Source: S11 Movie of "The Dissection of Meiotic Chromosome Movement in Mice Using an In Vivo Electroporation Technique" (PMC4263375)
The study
The authors electroporate DNA into the testes of live mice, then film spermatocytes to study chromosome movement in meiotic prophase I and the roles of microtubules and actin.

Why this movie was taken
It is one of a set of four comparing a control with nocodazole (destabilises microtubules), cytochalasin D (depolymerises actin) and both drugs. This one has 10 µM cytochalasin D. The cell is a wild-type spermatocyte from a 17-day-old male (the matching figure says pachytene), about 24 h after electroporation, in medium at 33°C on an adhesive-coated dish. Green: GFP-TRF1 (telomeres) and GFP-SCP3 (chromosome axes), both in the same colour. Blue: Hoechst (DNA; intensely stained regions are pericentromeric heterochromatin). Single panel. Stacks of 7-12 sections, 1 µm apart, were taken; the movie is probably a projection, but this is not stated. One frame every 30 s; the caption says 3.5 min, and the file has 7 frames. No printed clock or scale bar.

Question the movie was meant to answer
How do the telomeres, the heterochromatin and the outline of the nucleus behave over time when actin is depolymerised?

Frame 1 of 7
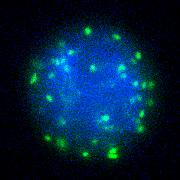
This is the nucleus of a spermatocyte, probably in pachytene, when homologous chromosomes are synapsed along their lengths and their telomeres are anchored in the nuclear envelope. In mouse meiosis, SUN1 and KASH5 are known to link these telomeres across the envelope to cytoplasmic dynein, which pulls them along microtubules. Earlier in prophase this helps homologues pair; in pachytene the ends still move, and the pulling can drag heterochromatin and deform the envelope. Actin's part is less clear, so cytochalasin D tests whether movement and nuclear shape persist when filaments are depolymerised but microtubules are not directly targeted.

The telomeres are dispersed rather than gathered in a bouquet, as expected for pachytene: more than two dozen GFP foci dot the nucleus, many along its rim. Those over the interior probably sit on the upper or lower envelope, if this is a projection. TRF1 probably accounts for most of these dots, since SCP3 would trace axes and no continuous axes are resolved. Some foci lie close together, including a bright pair at the rim, and several overlap stronger Hoechst patches, consistent with mouse centromeres lying near one chromosome end. The chromatin outline is roughly round, without an obvious protrusion. Whether the telomeres are moving cannot be judged from one time point.

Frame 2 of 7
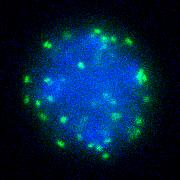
The chromosome ends remain highly mobile in cytochalasin D. Within one 30-s interval the GFP foci are so thoroughly rearranged that few can be matched with confidence. The bright rim pair has gone from its former place, a compact bright cluster now sits at a different part of the rim, and other foci gather near the opposite ends of the nucleus.

The stronger Hoechst regions have changed position too, now lying near the rim as four separate patches with GFP foci at or beside them. Heterochromatin is therefore probably carried along with the telomeres. No single turn accounts for the new arrangement: turns of about 40 degrees in either sense fit the chromatin equally poorly. The nucleus may have tilted or rolled while individual ends slid along the envelope, but a 30-s gap cannot separate these.

Dynein pulling on microtubules could supply this force without actin filaments, although the frames show neither motor nor drug effect directly. The chromatin becomes slightly elongated, about 14% longer than wide compared with about 5% before, with heterochromatin near both ends, but no clear protrusion forms.

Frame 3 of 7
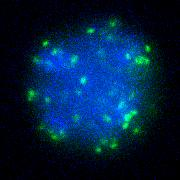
The chromosomes keep moving with actin targeted, and this interval looks more like turning of the whole nuclear contents than scattered jiggling. The four main Hoechst-rich regions have each shifted round the periphery. Together with GFP foci along their borders, they fit a clockwise turn of about an eighth of a revolution in 30 s. On that reading, the compact rim cluster travelled with its heterochromatin and is the bright, now more elongated group beside it. The matching is provisional, because similar patches this evenly spaced could also fit a turn the other way.

Not every focus fits one rigid turn. The bright one over the interior does not, so some ends probably also slide independently along the envelope, or the nucleus tilts. Unequal dynein pulls on many anchored telomeres could produce both motions, dragging pericentromeric heterochromatin along, though the motor remains inferred.

The outline is slightly more uneven but without a definite protrusion, so strong movement does not require marked deformation here.

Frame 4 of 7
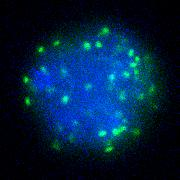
The nuclear contents now seem to shift together rather than turn in the plane. Two heterochromatin patches on opposite sides of the nucleus move roughly the same way, by about a tenth to a sixth of the nuclear diameter, while the outline moves far less. That argues against simple drift of the cell. Foci at the border of the farther-moving patch travel with it, the bright interior focus seems to move in parallel by up to a fifth of the diameter, and the compact rim cluster on the far side follows over a shorter distance. The other two patches hardly follow, so the motion is not one rigid shift.

A roll about an axis lying in the image plane could produce this if most of the matched structures lie on one face of the nucleus, since the near and far faces should move in opposite directions. The evidence is strongest for chromatin, because the GFP foci as a set cannot be matched securely.

The other bright rim group appears as a looser chain of separate foci, so some ends probably slide relative to their neighbours, though a changed viewing angle could also spread them.

An imbalance of dynein pulls across the envelope could roll the nucleus and drag heterochromatin along. Movement this large persists in cytochalasin D, again without a clear protrusion.

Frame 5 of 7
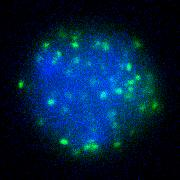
The nucleus has switched from rolling to turning. The telomere foci now follow a mostly clockwise path: the foci that had spread into a chain keep roughly their order and spacing as they shift together, the bright rim cluster and its neighbour sweep along the rim in the same sense, and the heterochromatin patch on the far side moves the opposite way, with foci still at its border. Opposed shifts on opposite sides indicate rotation, by roughly 20 to 30 degrees in 30 s, not drift.

The turn is not rigid. The rim cluster travels about a quarter of a nuclear diameter, farther than the chain, and some interior foci do not fit, so tilt or independent sliding along the envelope probably contributes.

Such a change of axis would be expected if the balance of dynein pulls on many anchored ends keeps shifting, though no motor is visible. Vigorous rotation thus continues in cytochalasin D, and the outline still shows no clear protrusion.

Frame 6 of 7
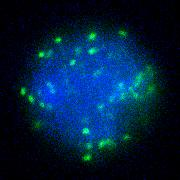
The nucleus appears to have reversed its turn, from clockwise to counterclockwise, though unevenly. Heterochromatin near one side of the rim has moved by about a fifth of the nuclear diameter, and a pair of telomere foci probably travelled with it. The compact rim cluster and its smaller neighbour shift in the same rotational sense, while the nuclear outline stays nearly centred, so drift of the cell is unlikely.

The heterochromatin swings by roughly 35 degrees, matched rim foci by only about 15 to 20, and the chromatin and rim foci overall by about 10, while the central foci show no clear turn in this sense. The former chain does not fit the turn either. Its foci are less distinct, through tilting, independent sliding or movement during the stack, and some of the elongated signal there could be short stretches of SCP3-marked axis. Near the heterochromatin, several foci now form a short row along the rim, though their earlier positions are uncertain.

A reversal within 30 s is compatible with competing dynein pulls whose balance shifts, rather than steady one-way drive. With actin targeted, heterochromatin and telomeres still move far, without an obvious protrusion, although this is a weaker collective turn than the one before.

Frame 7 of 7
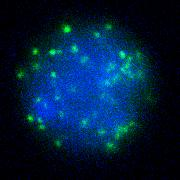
The nucleus keeps turning counterclockwise, now almost as one body, which supports the reversal inferred last time. Telomere foci around the rim, the lower rim cluster and the diffuse group on the opposite side from the heterochromatin all shift in the same sense, by roughly 20 to 25 degrees in 30 s. The heterochromatin patch turns about as far, so it now moves with the telomeres instead of outpacing them.

Some interior foci shift farther than this turn predicts, and the diffuse group moves inward, so the nucleus probably also tilts. The short row of foci beside the heterochromatin is now tighter, perhaps through local sliding, although tilt could bring the foci together.

Coherent turning fits dynein pulls that temporarily favour one direction, with the motor still inferred. The outline remains roughly round, so in this cell large rotations persist through the last frame in cytochalasin D without clear deformation. Whether actin tunes their speed requires the control.

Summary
In this wild-type spermatocyte, probably in pachytene, chromosome ends marked mainly by GFP-TRF1 dot the nucleus. In mouse meiosis, SUN1–KASH5 bridges are known to couple these ends to dynein on microtubules (PMC9242646). Unequal pulls on many ends could turn the whole nucleus and carry pericentromeric heterochromatin along.

The telomeres start dispersed at 0 s. By 30 s they are so rearranged that few can be matched, and no single turn explains the change. The shift to 60 s fits a clockwise turn of about 45–50 degrees best, though the evenly spaced heterochromatin leaves the opposite turn possible. Between 60 and 90 s, heterochromatin patches on opposite sides move roughly the same way while the outline moves far less, perhaps because the contents roll. The nucleus then turns mostly clockwise by 120 s, apparently reverses by 150 s in a weak and uneven turn, and turns counterclockwise more coherently, by about 20–25 degrees, by 180 s. Some foci do not fit these turns, so individual ends probably slide too, or the nucleus tilts. The seven frames span 3.0 min, and the motion has not stopped by the last one.

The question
In this cell, telomeres keep moving far in every 30-s interval with actin targeted, in directions that change. Heterochromatin mostly travels with the foci at its border, most clearly in frames 3–4 and 6–7. The outline stays roughly round, with mild elongation and unevenness but no clear protrusion: the chromatin is 4–14% longer than wide.

The movie answers the descriptive question partly. Only the turn between frames 6 and 7 is secure for the telomeres as a set; the others rest on a few landmarks, and 30-s sampling gives only net movement. In the matched untreated movie the telomeres also keep moving and the chromatin is similarly round, 4–17% longer than wide. With one cell each, this cannot show whether actin loss altered speed or shape changes. Nor does this one cell show that actin was fully depolymerised, or that microtubules and dynein supply the force.

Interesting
1. The nucleus seems to reverse its turn between frames 5 and 6. Competing motors could be shifting balance, or the microtubule array could be reorganising. Pachytene spermatocytes in cultured tubules also wiggle rather than turn steadily, mostly at 0.5–1.5 degrees per second (PMC6096571), so reversal need not be an effect of the drug. Confidence is moderate to low, since the turn is weak and sparse sampling can mislead about direction. Three-dimensional tracking every 1–2 s with labelled microtubules, plus dynein inhibition, would test it.

2. A bright telomere group near the rim persists, as far as foci can be matched, from frame 3 to 7, while another loosens into a chain by frame 4 and is indistinct by frame 6. Some ends may share a microtubule bundle or fused heterochromatin, while others move separately. Confidence is low to moderate, as tilt changes apparent spacing. Separate centromere and telomere labels with microtubule imaging would help.

3. Heterochromatin apparently turned farther than matched rim foci by frame 6, about 35 against 15–20 degrees, but about equally by frame 7. Chromatin may be flexibly coupled to the envelope, or the patch may lie at a different depth. Confidence is low. Tracking heterochromatin, telomeres and a lamina or nuclear-pore marker in three dimensions would distinguish these.

